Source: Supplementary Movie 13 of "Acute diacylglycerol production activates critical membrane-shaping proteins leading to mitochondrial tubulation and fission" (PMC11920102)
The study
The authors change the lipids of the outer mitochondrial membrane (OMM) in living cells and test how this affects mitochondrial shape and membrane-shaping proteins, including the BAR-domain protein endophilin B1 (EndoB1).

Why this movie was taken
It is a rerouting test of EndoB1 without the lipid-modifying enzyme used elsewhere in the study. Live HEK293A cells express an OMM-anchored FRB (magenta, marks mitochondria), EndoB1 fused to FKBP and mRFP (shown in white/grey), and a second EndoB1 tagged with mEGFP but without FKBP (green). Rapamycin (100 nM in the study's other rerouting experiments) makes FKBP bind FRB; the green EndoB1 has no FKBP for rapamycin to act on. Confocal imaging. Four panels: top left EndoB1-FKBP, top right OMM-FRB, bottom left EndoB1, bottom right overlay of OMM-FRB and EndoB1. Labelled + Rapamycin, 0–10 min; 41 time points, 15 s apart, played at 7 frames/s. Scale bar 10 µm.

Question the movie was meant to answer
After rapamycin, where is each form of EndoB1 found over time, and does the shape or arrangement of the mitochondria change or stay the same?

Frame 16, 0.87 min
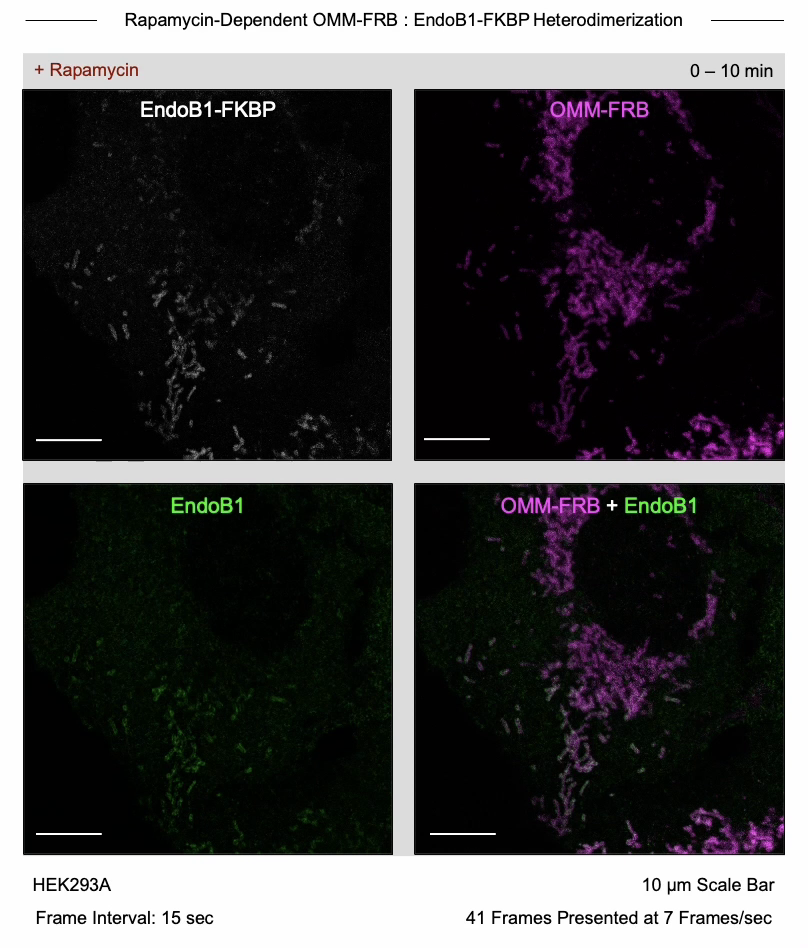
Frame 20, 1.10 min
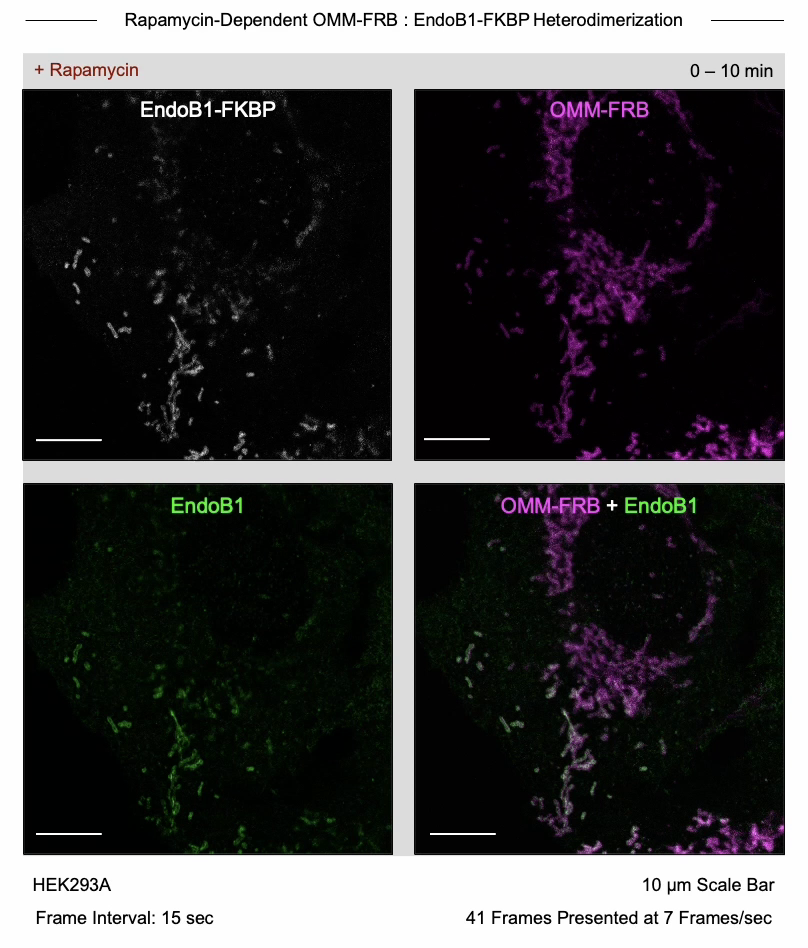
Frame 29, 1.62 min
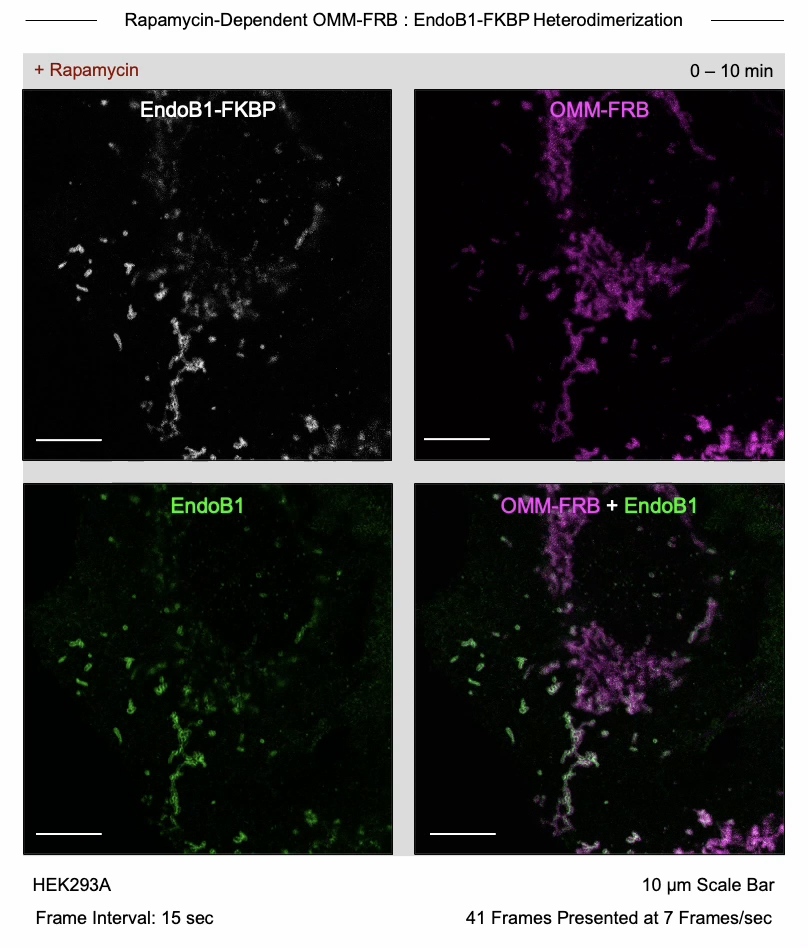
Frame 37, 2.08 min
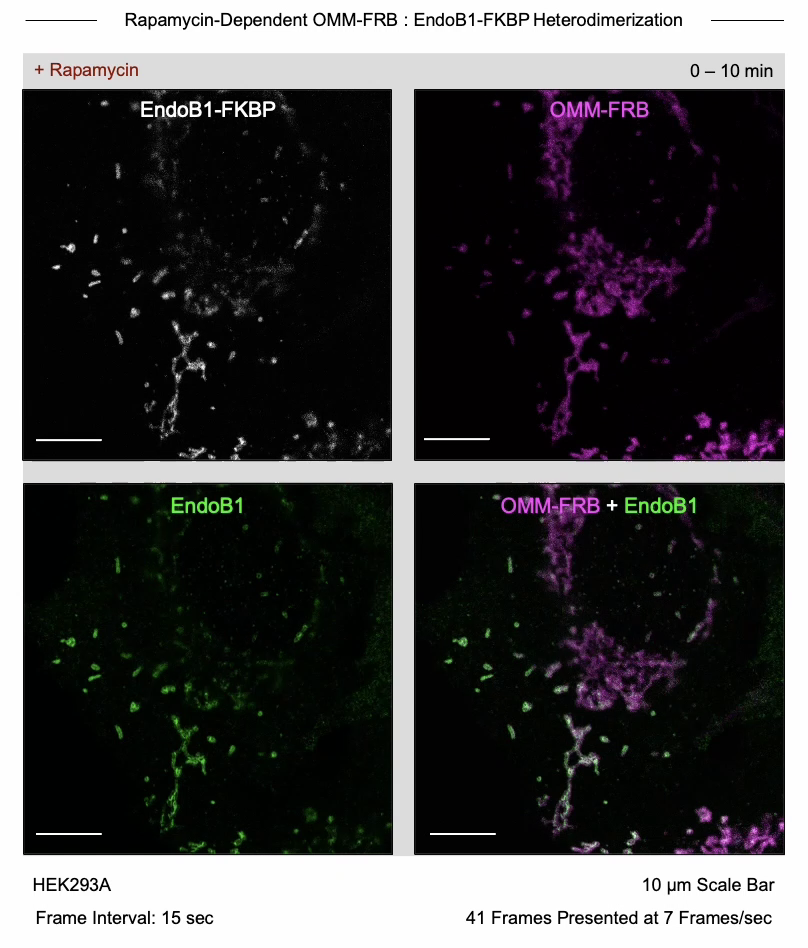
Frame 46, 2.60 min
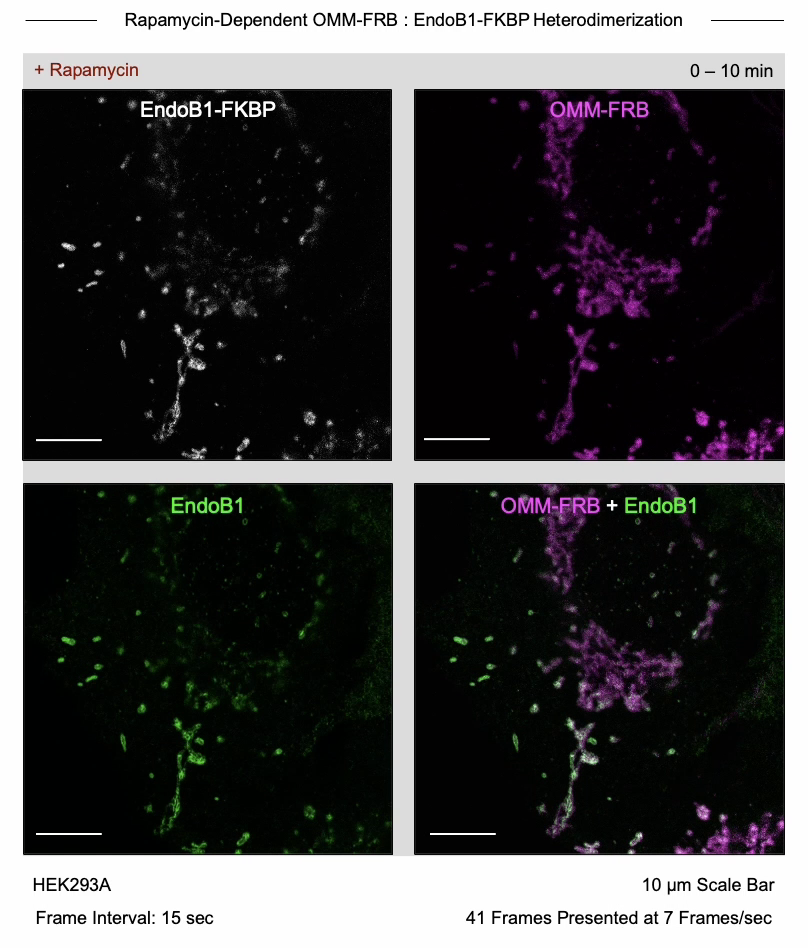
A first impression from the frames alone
Mitochondria collapse into thicker, clumped bodies within about a minute of EndoB1 docking, without the lipid-modifying enzyme. Seen: slender, partly parallel tubules are steady to 0.81 min. They then draw into thick bodies between about 1.1 and 2.1 min, the strand separates from the network, and tubules in the lower-edge cell ball up in the same period. The background sets this movie up as a test without lipid change, so shape might have been expected to stay constant. Inference: recruitment is the trigger because of the close timing in two cells. Candidates are crosslinking of FRB by two-tag EndoB1-FKBP dimers, BAR-coat adhesion, or loss of tension or tethers to the cytoskeleton. Whether EndoB1 itself or bivalent crosslinking is responsible is unresolved.

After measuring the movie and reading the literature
Mitochondrial threads bunch up after forced EndoB1 docking
In one movie, one strand of mitochondria starts to shorten and bunch within about 15 seconds of a membrane-shaping protein being forced onto it and has lost over a third of its traced length 90 seconds after docking is seen, a change the source paper already mentions and whose cause is untested.

What could not be tested comes first. No other movie reroutes EndoB1, and there is no inert dimeric cargo, rapamycin-alone movie or z-stack. The cause of the shape change is therefore inferred.

What is seen is a shape change in one strand of one cell. Before docking the strand is a loose bundle of thin, partly parallel tubules. EndoB1-FKBP appears on them at 1.0 min; over the next points the tubules come together into a shorter, thicker cord. Traced length falls from 78-83 um to 49 um at 2.5 min, about 90 s after docking is seen, with the summed outer-membrane signal roughly kept. Shortening is measured in 3 of 5 regions, but thickening by 2.5 min in only 1 of 5. The cropped second cell balls up by eye, yet its width does not rise by then and its area later recovers. The dense core barely changes. Separation of the strand from the network was not confirmed.

Docking as the trigger fits the timing. Across the field, regions with more EndoB1 compact more, but these are also the sparser regions and lose some signal, so this is weak support. In Movie 8, where a lipid enzyme docks instead, traced length also falls, with more pieces rather than fewer; length loss alone is therefore not specific. In the authors' stills, one cell each, dimerization-deficient EndoB1 and the inactive enzyme dock without collapse, as does the C-terminal fragment in two cells. Against this, wild-type EndoB1-FKBP gives only a mild change in the other published cell, Supp Fig 12d, so marked change is seen in 1 of 2.

The likeliest explanation, about 50%, is that EndoB1 assemblies with two or more FKBP tags crosslink FRB on neighbouring tubules. The iCMM protocol is the nearest outside case: docking of cargo YF clusters mitochondria without fusion, while mYF does not. Adhesion by an EndoB1 coat remains possible, because L227D removes dimerization and coat together. A monomeric and a dimeric inert FKBP cargo in matched cells would decide.

The source paper already says that forced EndoB1 assembly 'drastically altered the mitochondrial network morphology', citing this movie, without tubulation or detectable bulk fission, and Supp Fig 12c shows this cell. Only the time course and measurement in one strand are added. It scores low: real, already reported and probably of a known kind.

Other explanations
(1) BAR-coat adhesion or scaffolding by EndoB1: about 25%. For: L227D removes this too. Against: authors saw no tubulation or hyper-constriction without DAG; a non-BAR cargo also clusters mitochondria. Not separable from crosslinking here. (2) Loss of tethers or tension, with retraction: about 12%. For: short separate mitochondria lose length without measured thickening. Against: no marker; nothing direct. (3) Rapamycin or docking of any cargo: about 5%, given PLC-DEAD, L227D and EndoB1-CT stills (4 cells in all). (4) Focus, bleaching or display: about 5% for the strand; not excluded for the right and left regions. Remaining about 3%: other.

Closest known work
Nearest: PMC11920102 (source, opened), which reports this event in words. Next: PMC8353406 (iCMM protocol, opened): rapamycin docking of YF on Tom20-CR gives 'a large punctate structure of mitochondria (due to clustering rather than fusion of mitochondria)' on a scale of minutes; mYF does not. Same FKBP/FRB logic and clumping; differs in cargo (no BAR protein), HeLa cells, coarse time sampling. Primary paper (Miyamoto et al. 2021) not found in the search. PMC6533734 (opened): its text says whole organelles can be crosslinked with a dimeric nanobody, with lysosomes as the example in the passage read. PMC2845799 (opened): no hit for clumping words in its text. PMC11799418 (opening only): EndoB1 membrane scaffolding. Left as new: only the time course and length measurement in one strand.

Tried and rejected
Failed scripts: checks (scale-bar detection); scale then set at about 66 px per 10 um from the displayed bar. Separation by empty rows: not supported. Hole count as a merging measure: too noisy, dropped. Movie 8 (FKBP-PLC) as docking control came out poorly: full-ROI length also fell after docking (407-472 before, 365-414 um from 30 s after docking is first seen) with summed OMM nearly flat, so length loss alone is not specific to EndoB1 clumping; its pieces rose (50-65 to 63-83), pointing to fragmentation, while the strand's fell from 10-12 to 7-10. Its local ROI swung 91-121 um before docking, showing large noise, so the strand's short baseline of 4 points is a limit. Tile-wise dose relation: kept only as weak evidence because dose and density are linked; no partial correlation was run. Movie 1 viewed only. Literature searches gave few direct hits.

